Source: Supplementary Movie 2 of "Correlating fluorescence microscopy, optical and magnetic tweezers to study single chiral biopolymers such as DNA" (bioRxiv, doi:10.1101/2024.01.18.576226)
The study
The authors build an instrument combining optical tweezers, magnetic tweezers and fluorescence microscopy on one inverted microscope, and use it to stretch and twist single DNA molecules held parallel to the focal plane. There are no cells; the DNA is a construct of about 15 kbp made from a lambda phage DNA fragment with a chemical handle at each end.

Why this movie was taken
It is a representative force-extension experiment in brightfield, with no fluorescent dye. Single panel. Labels mark the optically trapped bead (upper; 3 µm, magnetic), the anchor bead (lower; 5 µm, stuck to the glass) and the position of the DNA tether, which links the beads. In the paper's stretch-release protocol the magnetic rotation is off and the stage carrying the anchor bead is driven back and forth at about 1 Hz, with an amplitude of about 5 µm. The printed clock runs from 0.00 to 9.16 s. Scale bar 2 µm.

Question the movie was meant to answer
How do the two beads move relative to each other, and how does the trapped bead respond, during repeated stretch and release?

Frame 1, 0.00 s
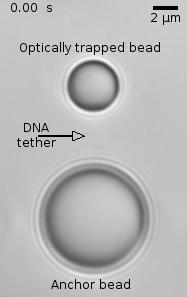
A single DNA molecule of about 15 kbp, roughly 5.1 µm at 0.34 nm per base pair, should bridge the two beads here, held by chemical handles at its ends. It is 2 nm wide and undyed, so brightfield cannot show it, and the arrow marks only its expected position. The glass-bound anchor bead moves with the stage, while the laser holds the smaller bead like a weak spring. DNA resists extension in two regimes. Well below contour length, thermal bending crumples the helix, and straightening it costs only entropy and little force. Near full length, the bends are exhausted, tension climbs steeply and the helix itself begins to stretch. When the anchor retreats, that tension should pull the trapped bead off the trap centre, and its displacement times trap stiffness gives the force. With magnetic rotation off, stretch is probed without imposed twist.

One frame cannot tell whether the molecule starts slack or taut. The facing bead outlines lie roughly 3–5 µm apart, depending on whether nominal bead diameters or the scale bar set the scale, which is below but close to the contour length. The attachment points need not lie on the facing surfaces either, so the DNA could already be near full extension and holding the trapped bead off centre. There is no zero-force reference yet, and only later motion can confirm the tether.

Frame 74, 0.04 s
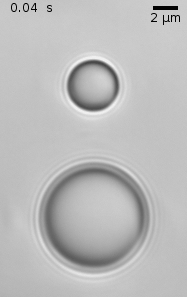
The tether's ends are already being brought together, although 40 ms allows only a barely measurable step. The anchor bead moves toward the trapped bead by about 0.05 µm on the printed scale, and the trapped bead may shift away from it by 0.02–0.03 µm, at the edge of detection. A step this small changes the DNA's extension by well under 1%.

The anchor's step corresponds to about 1.4 µm/s. In mid-stroke, a 1 Hz drive of about 5 µm amplitude would move it at 10 µm/s or more, so either the stage is near a turning point or this drive is slower than stated.

The molecule itself is not static. Any bends left in a 15 kbp DNA should rearrange within tens of milliseconds, but the trap probably confines the bead's resulting jitter to nanometres or tens of nanometres. A trapped bead that recoils as the anchor approaches would suggest falling DNA tension, but one step this small cannot separate that from jitter, so the tether remains untested.

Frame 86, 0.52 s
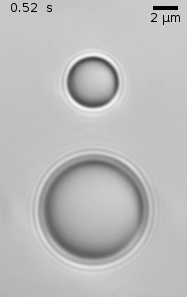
The tether is relaxing, and the trapped bead's response shows that the DNA was already carrying tension. The anchor bead approaches steadily by about 0.65 µm on the printed scale, while the trapped bead moves away from it by about 0.3 µm. Contact cannot be pushing it across a gap of micrometres, and drag at this speed should shift it only nanometres. The trap is therefore probably pulling the bead back toward its centre as DNA tension falls. The apparent gap probably underestimates the tether length, perhaps because the attachment points are not on the facing surfaces.

The gap closes by only about 0.35 µm, so trap recoil takes up nearly half the approach. Such sharing suggests a DNA stiffness comparable to the trap's, as expected near full extension. The stage keeps the speed it had at the start, about 1.4 µm/s, so it was already in steady motion then.

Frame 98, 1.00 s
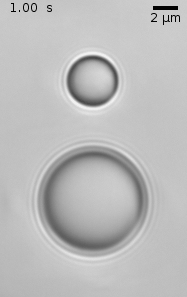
The DNA is passing from its taut regime into its soft, entropic one. The anchor bead keeps approaching without reversal, by about 0.7 µm on the printed scale, at nearly the same speed as before. The trapped bead, however, recoils only about 0.1 µm, against about 0.3 µm in the previous interval. Trap recoil now takes up only about a seventh of the approach, and the rest shortens the tether. With a constant trap stiffness, this means the molecule has become several times more compliant, as expected when tension falls enough for thermal bends to return along the helix. An untethered bead would not show this early recoil followed by near-arrest, so the tether is now better supported.

The trapped bead is probably close to its trap centre, giving an approximate zero-force reference. By that measure, DNA tension held it roughly 0.4 µm off centre at the start. One second of one-way motion also argues that this drive is slower than 1 Hz.

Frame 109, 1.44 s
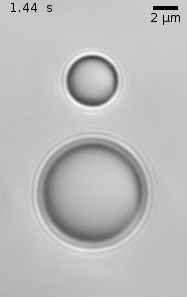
The DNA is now well into its entropic regime, too slack to displace the trapped bead measurably. The anchor bead keeps approaching at about 1.5 µm/s, adding roughly 0.65 µm on the printed scale, while the trapped bead shifts along the tether by no more than a few hundredths of a micrometre. Nearly the whole stroke therefore brings the DNA ends closer together. Thermal bends should be refilling the helix, and the remaining tension is probably below a piconewton, which a typical trap balances with a displacement of only nanometres.

The still bead strengthens its position as an approximate zero-force reference. It also shows that flow from the approaching anchor does not visibly push it, so the earlier recoil is better explained by falling tension than by drag. A detached tether would look the same now; only a renewed pull during re-stretching can exclude that. With no reversal yet, a symmetric cycle would last nearly 3 s or longer.

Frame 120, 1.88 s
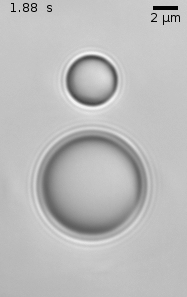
The DNA keeps coiling up, and each further bit of slack now changes its tension very little. The anchor bead approaches by another 0.6 µm or so on the printed scale, again at about 1.4 µm/s, while the trapped bead stays put to within a few hundredths of a micrometre.

Since the start, the ends have come about 2.2 µm closer, after subtracting trap recoil. If the molecule began near its 5.1 µm contour length, its end-to-end distance is now probably 55–65% of that, depending on whether the printed scale or nominal bead size is right. The worm-like chain model predicts only 0.1–0.2 pN there, too little to move the trapped bead visibly.

The unchanging approach speed suggests a triangular rather than sinusoidal drive. With no reversal, a symmetric cycle would take at least about 3.7 s, further from the stated 1 Hz. Detachment still cannot be excluded until re-stretching.

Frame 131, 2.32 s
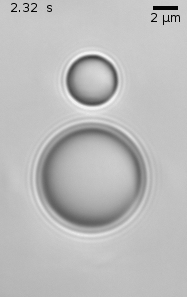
The DNA is slackening further, and its remaining entropic pull is now so weak that water flow could matter beside it. The anchor bead comes about 0.6 µm closer on the printed scale, still without reversal, while the trapped bead shows no clear shift. Nearly all of this motion therefore shortens the molecule's end-to-end distance, probably to 45–60% of contour length given the same scale uncertainty. There the worm-like chain model predicts about 0.1–0.15 pN, only slightly less than before.

The bead surfaces are now only 1–1.4 µm apart, so flow driven by the anchor should couple more strongly to the trapped bead. Even full Stokes drag at the anchor's speed would be about 0.04 pN, opposing the DNA's pull. A typical trap would turn either force into nanometres, so the still bead cannot separate them or exclude detachment. A symmetric cycle would now last at least 4.6 s.

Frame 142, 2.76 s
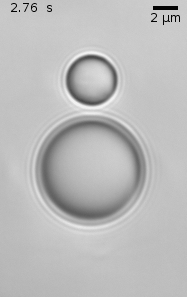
The DNA is now short enough end to end that most of its length can wander in thermal bends, and its pull is still fading. The anchor bead closes in by another 0.6 µm or so on the printed scale, at the same 1.4 µm/s and without reversal, while the trapped bead shows no clear shift. The molecule probably spans only 35–55% of its contour length, where the worm-like chain model predicts about 0.06–0.13 pN. It should still be extended beyond its relaxed coil size of roughly 0.7 µm, so some entropic pull remains.

The bead surfaces are probably still 0.5–0.8 µm apart; their overlapping rings are diffraction, not contact. The trapped bead is not pushed away, so neither collision nor squeezed-out water exerts a force large enough to see. At this speed the beads would meet within about a second, so reversal should come soon. Detachment still cannot be excluded, and a symmetric cycle would now last at least 5.5 s.

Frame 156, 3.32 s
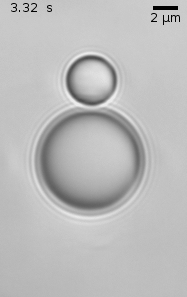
The DNA is losing nearly the last of its extension and now behaves almost like a relaxed coil. The anchor bead approaches by another 0.75 µm or so on the printed scale, still at about 1.4 µm/s and without reversal, while the trapped bead barely shifts along the tether. The ends are probably 20–45% of contour length apart, where the worm-like chain model predicts only 0.03–0.08 pN.

The water film between the beads may now resist approach as strongly as the DNA pulls, perhaps 0.1 pN at a 0.2 µm gap, but in the opposite direction. The trapped bead is not driven away, which argues against hard contact although the outlines nearly meet. Its image is slightly smaller and brighter inside, so it may be shifting along the weaker optical axis, though overlapping diffraction rings could also explain this.

The anchor has travelled about 4.5 µm, close to the stated 5 µm amplitude. Only re-stretching can test the tether.

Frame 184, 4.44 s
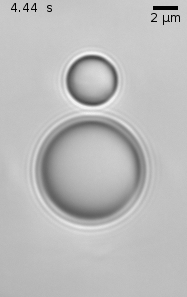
The DNA has passed its shortest extension and is being drawn out again, still too weakly to pull the trapped bead. The anchor bead approaches by another 0.3–0.4 µm on the printed scale, reverses near 3.6 s, and then retreats at the same 1.4 µm/s. The trapped bead barely moves along the tether, as expected: the ends are back to roughly their separation at 2.76 s, where the predicted pull was about 0.1 pN.

At closest approach the bead images overlap, yet the anchor does not push the trapped bead ahead of it. The trapped bead instead yields by about 0.1 µm across the line between the beads, brightens, and recovers both position and brightness as the anchor leaves. The bead centres may lie at different heights, so that a close pass nudges the trapped bead sideways and along the optical axis. Alternatively, the anchor may refract part of the trapping beam, or overlapping diffraction may alter the image. The trapped bead is not dragged along either, arguing against strong bead–bead adhesion.

The approach since the movie began covered about 5 µm in 3.6 s. That may be only part of a stroke, so a symmetric cycle takes at least about 7 s, not 1 s. An intact tether should pull visibly after roughly 6.2 s.

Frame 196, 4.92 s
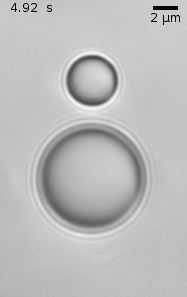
The DNA is being drawn out of its coil, but extension is still costing it mainly entropy, so the trap feels almost nothing. The anchor bead retreats steadily by about 0.7 µm on the printed scale, again at 1.4 µm/s, while the trapped bead shows no clear shift. Nearly all of that motion therefore lengthens the tether. The ends are probably back to 45–60% of contour length, about the separation at 2.32 s, where the predicted pull is 0.1–0.15 pN.

Water dragged by the retreating anchor now pulls in the same direction as the DNA rather than against it. The trapped bead's unchanged position shows that neither force, nor their sum, is large enough to see. Pulling is also slow for the molecule: a 15 kbp DNA probably relaxes within tens of milliseconds, so its bends should stay near equilibrium, with little hysteresis expected. Detachment remains possible until the taut regime returns.

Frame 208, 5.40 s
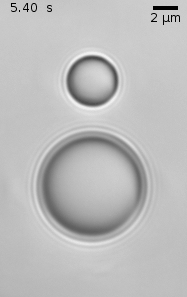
The DNA is losing its thermal bends as it is drawn out, but it remains far softer than the trap, so nearly all of the stroke still goes into extending the molecule. The anchor bead retreats by another 0.65–0.7 µm on the printed scale, steadily at 1.4 µm/s, while the trapped bead shifts toward it by no more than a few hundredths of a micrometre, too little to count as a pull.

The ends are probably back to 55–65% of contour length, close to the separation at 1.88 s. There the worm-like chain model predicts 0.1–0.2 pN and a stiffness of only about 0.1–0.2 pN/µm. Near 90% extension that stiffness should be about fifty times higher, so the trapped bead's response should begin abruptly.

Its similar position during release and stretching fits little hysteresis, but forces this small could not reveal any. Detachment also remains possible; the decisive pull is expected after about 6.2 s.

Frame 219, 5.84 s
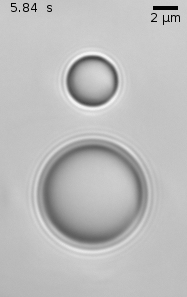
The DNA is giving up more of its thermal bends, but it is still in the soft, entropic part of its response and does not visibly pull the trapped bead. The anchor bead retreats by about another 0.6 µm on the printed scale, at an unchanged 1.4 µm/s, while the trapped bead stays where it was. Essentially the whole stroke therefore lengthens the tether.

The ends are probably back to about 60–75% of contour length, close to the separation at 1.44 s, where the trapped bead was equally still. The worm-like chain model predicts about 0.13–0.33 pN here. A trap of roughly 10 pN/µm would convert that into 10–30 nm, at or below what can be seen. The predicted stiffness has at least doubled since 5.40 s, to 0.1–0.5 pN/µm, but remains far below the trap's.

The absence of a pull is thus still expected, and does not yet count against an intact tether. If the tether holds, a small displacement toward the anchor should appear within the next few tenths of a second.

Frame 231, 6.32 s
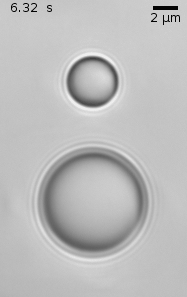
The DNA has spent much of its slack and is nearing the bend in its force-extension curve, where the trap should begin to feel it. The anchor bead retreats by another 0.65 µm or so on the printed scale at the same 1.4 µm/s. The trapped bead holds still for most of the interval, then ends perhaps 0.05 µm closer to the anchor. That shift is barely above the measurement limit, so it may be the onset of the pull but does not yet prove an intact tether.

More than nine-tenths of the stroke still goes into lengthening the molecule, now probably to 70–82% of contour length. The worm-like chain model predicts about 0.25–0.6 pN there, with stiffness rising to 0.3–1.5 pN/µm. A trap of roughly 5–15 pN/µm would yield by a few hundredths of a micrometre, matching the possible shift. Steady drag does not explain its late appearance, since the anchor's speed has not changed. If the tether holds, the next few tenths of a second should displace the trapped bead unmistakably.

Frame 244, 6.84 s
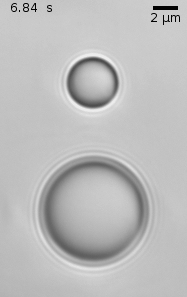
The DNA has probably used up most of its slack and is starting to pull the trapped bead off its trap centre, the reverse of the recoil seen during early release. The anchor bead retreats by another 0.7 µm or so on the printed scale, still at 1.4 µm/s. The trapped bead follows by about 0.1 µm, mostly late in the interval, ending roughly 0.17 µm from its slack position. Drag should weaken as the beads separate at constant speed, so it does not explain a growing shift. An intact tether is now the better reading, although the displacement is still modest.

The rise is gradual, as expected for a soft trap and a molecule just leaving its entropic regime. The DNA is likely near 83–90% of contour length, where the worm-like chain model predicts about 0.8–2 pN. A trap of about 5–18 pN/µm displaced this far would balance such a pull. If the retreat continues, the trapped bead should take a growing share of it.

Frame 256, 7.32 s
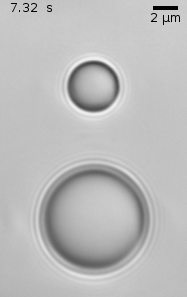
The DNA is now taut and pulls the trapped bead unmistakably, so the tether survived the whole release. The anchor bead retreats by about 0.65 µm on the printed scale, still at 1.4 µm/s. The trapped bead follows by about 0.3 µm, against 0.1 µm in the previous interval. Drag at constant speed cannot produce that rise, so detachment is excluded.

The trap now yields nearly half the stroke, and clearly more late than early in the interval, so the molecule has become about as stiff as the trap. The trapped bead sits nearly 0.5 µm off its slack position. When the beads had the same separation as at the start, its offset also matched the starting one, about 0.4 µm, which argues against large hysteresis or a slipping attachment. A worm-like chain pulling on a trap of constant stiffness suggests roughly 2–6 pN at 90–95% of contour length, depending on scale. This response alone does not prove that only one DNA links the beads.

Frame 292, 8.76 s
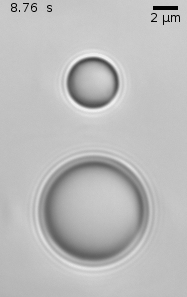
The DNA is pulled to its highest tension of the movie and then relaxes along nearly the same path. Until about 7.8 s the anchor bead retreats another 0.7 µm or so on the printed scale, and the trapped bead follows by about 0.5 µm, to about 0.95 µm off its slack position. The trap now yields about 70% of the stroke, so the molecule appears stiffer than the trap. The authors set the maximum extension so that the bead is just being pulled from the trap, so a weakening trap could add to this. Still, one 5.1 µm worm-like chain and a trap of constant stiffness reproduce the displacement within about 0.02 µm, giving roughly 4–12 pN at 94–97% of contour length. At that tension nearly all bends are straightened and the helix should lengthen by only about 1%, far below the overstretching plateau near 65 pN (PMC6187538).

The trap keeps hold: after reversal, the bead follows the anchor's approach back instead of jumping onto it, as an escaping bead does in a companion twisting experiment. It retraces its 7.32 s position by 8.28 s, then is about 0.17 µm from slack by 8.76 s, as at 6.84 s. At equal separations, stretch and release differ by no more than about 0.02 µm, so hysteresis or attachment slip is not resolved.

The retreat lasted about 4.2 s over nearly 6 µm, so a symmetric cycle takes about 8.4 s, and the movie began mid-release.

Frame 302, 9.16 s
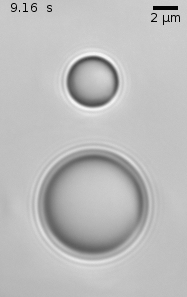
The DNA is giving up much of its last visible tension and returning to its soft, entropic regime, so the second release follows the course of the first. The anchor bead approaches by about 0.55 µm on the printed scale, still at 1.4 µm/s. The trapped bead recoils only about 0.08 µm, mostly in the first 0.3 s, and ends still about 0.09 µm off its slack position, so a weak pull remains. Trap recoil thus takes up about one-seventh of the stroke, and the rest shortens the tether as thermal bends probably return.

Relative to the reversal near 7.8 s, this moment mirrors about 6.4 s of the stretch, when the trapped bead was similarly displaced. The molecule is probably near 74–84% of contour length, at about 0.4–1 pN.

The matching strokes indicate a reversible, elastic tether with no visible slippage or melting, though visible displacement alone cannot exclude small hysteresis or a second DNA in parallel.

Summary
A single DNA molecule, unseen in brightfield, probably links a stage-driven anchor bead to a bead held in an optical trap. The DNA and trap act as springs in series: slack DNA is soft because it only loses thermal bends, whereas nearly straight DNA becomes as stiff as the trap or stiffer. The movie begins mid-release, with tension holding the trapped bead about 0.4 µm off its slack position. As the anchor approaches at about 1.4 µm/s, the trapped bead recoils almost fully by about 1 s and then stays still along the tether through closest approach near 3.6 s. During the retreat it remains still until about 6.2 s. Its offset is about 0.17 µm by 6.84 s, nearly 0.5 µm by 7.32 s and about 0.95 µm near 7.8 s, where I estimate roughly 4–12 pN. The anchor then reverses, and the trapped bead is within 0.1 µm of slack by 9.16 s as the DNA softens again. The DNA was probably near equilibrium throughout.

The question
The movie clearly answers how the beads move. The anchor makes steady, nearly triangular strokes of about 5–6 µm, while the trapped bead responds only when the DNA is nearly taut. It is still along the tether from 1.44 to about 6.2 s, including 4.44 s, and displaced toward the anchor at 0.00, 7.32 and about 7.8 s. At 9.16 s a small pull remains. Repetition is only partly shown: one full stretch lies between two partial releases. The cycle is about 8.4 s, not 1 s, by the printed clock. The largest stretch is meant to bring the bead just to the point of leaving the trap; the bead was not lost. Absolute force is not answered, because trap stiffness is not given and the scale bar makes both beads larger than nominal.

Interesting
The tether retraces its response after its highest tension: at equal bead separations, stretch and release differ by no more than about 0.02 µm. This suggests that the duplex stays intact, without lasting melting or attachment slip. I am fairly sure, though nanometre-scale differences would be missed. Nanometre tracking at several pulling speeds and peak forces would reveal hysteresis.

The trap's share of the stroke rises from nearly half to about 70%. One worm-like chain of 5.1 µm on a trap of constant stiffness fits the whole curve, but two parallel molecules on a trap twice as stiff would fit equally well, and a trap weakening near its limit could contribute. I am sure of the rise, less of its cause. Trap calibration and twisting would help: an unnicked molecule attached by several strands at each end should supercoil, and two should braid.

Near closest approach the trapped bead brightens and shifts about 0.1 µm sideways, across the line between the beads, then recovers; it is neither pushed ahead nor stuck. It may be yielding along the optical axis to an anchor at another height, or the anchor may disturb the trapping beam. If the heights differ, the DNA's pull may also be tilted out of plane. I am sure of the change in the image, unsure of its cause, because overlapping diffraction could contribute. Three-dimensional tracking and an untethered bead pair would test this.

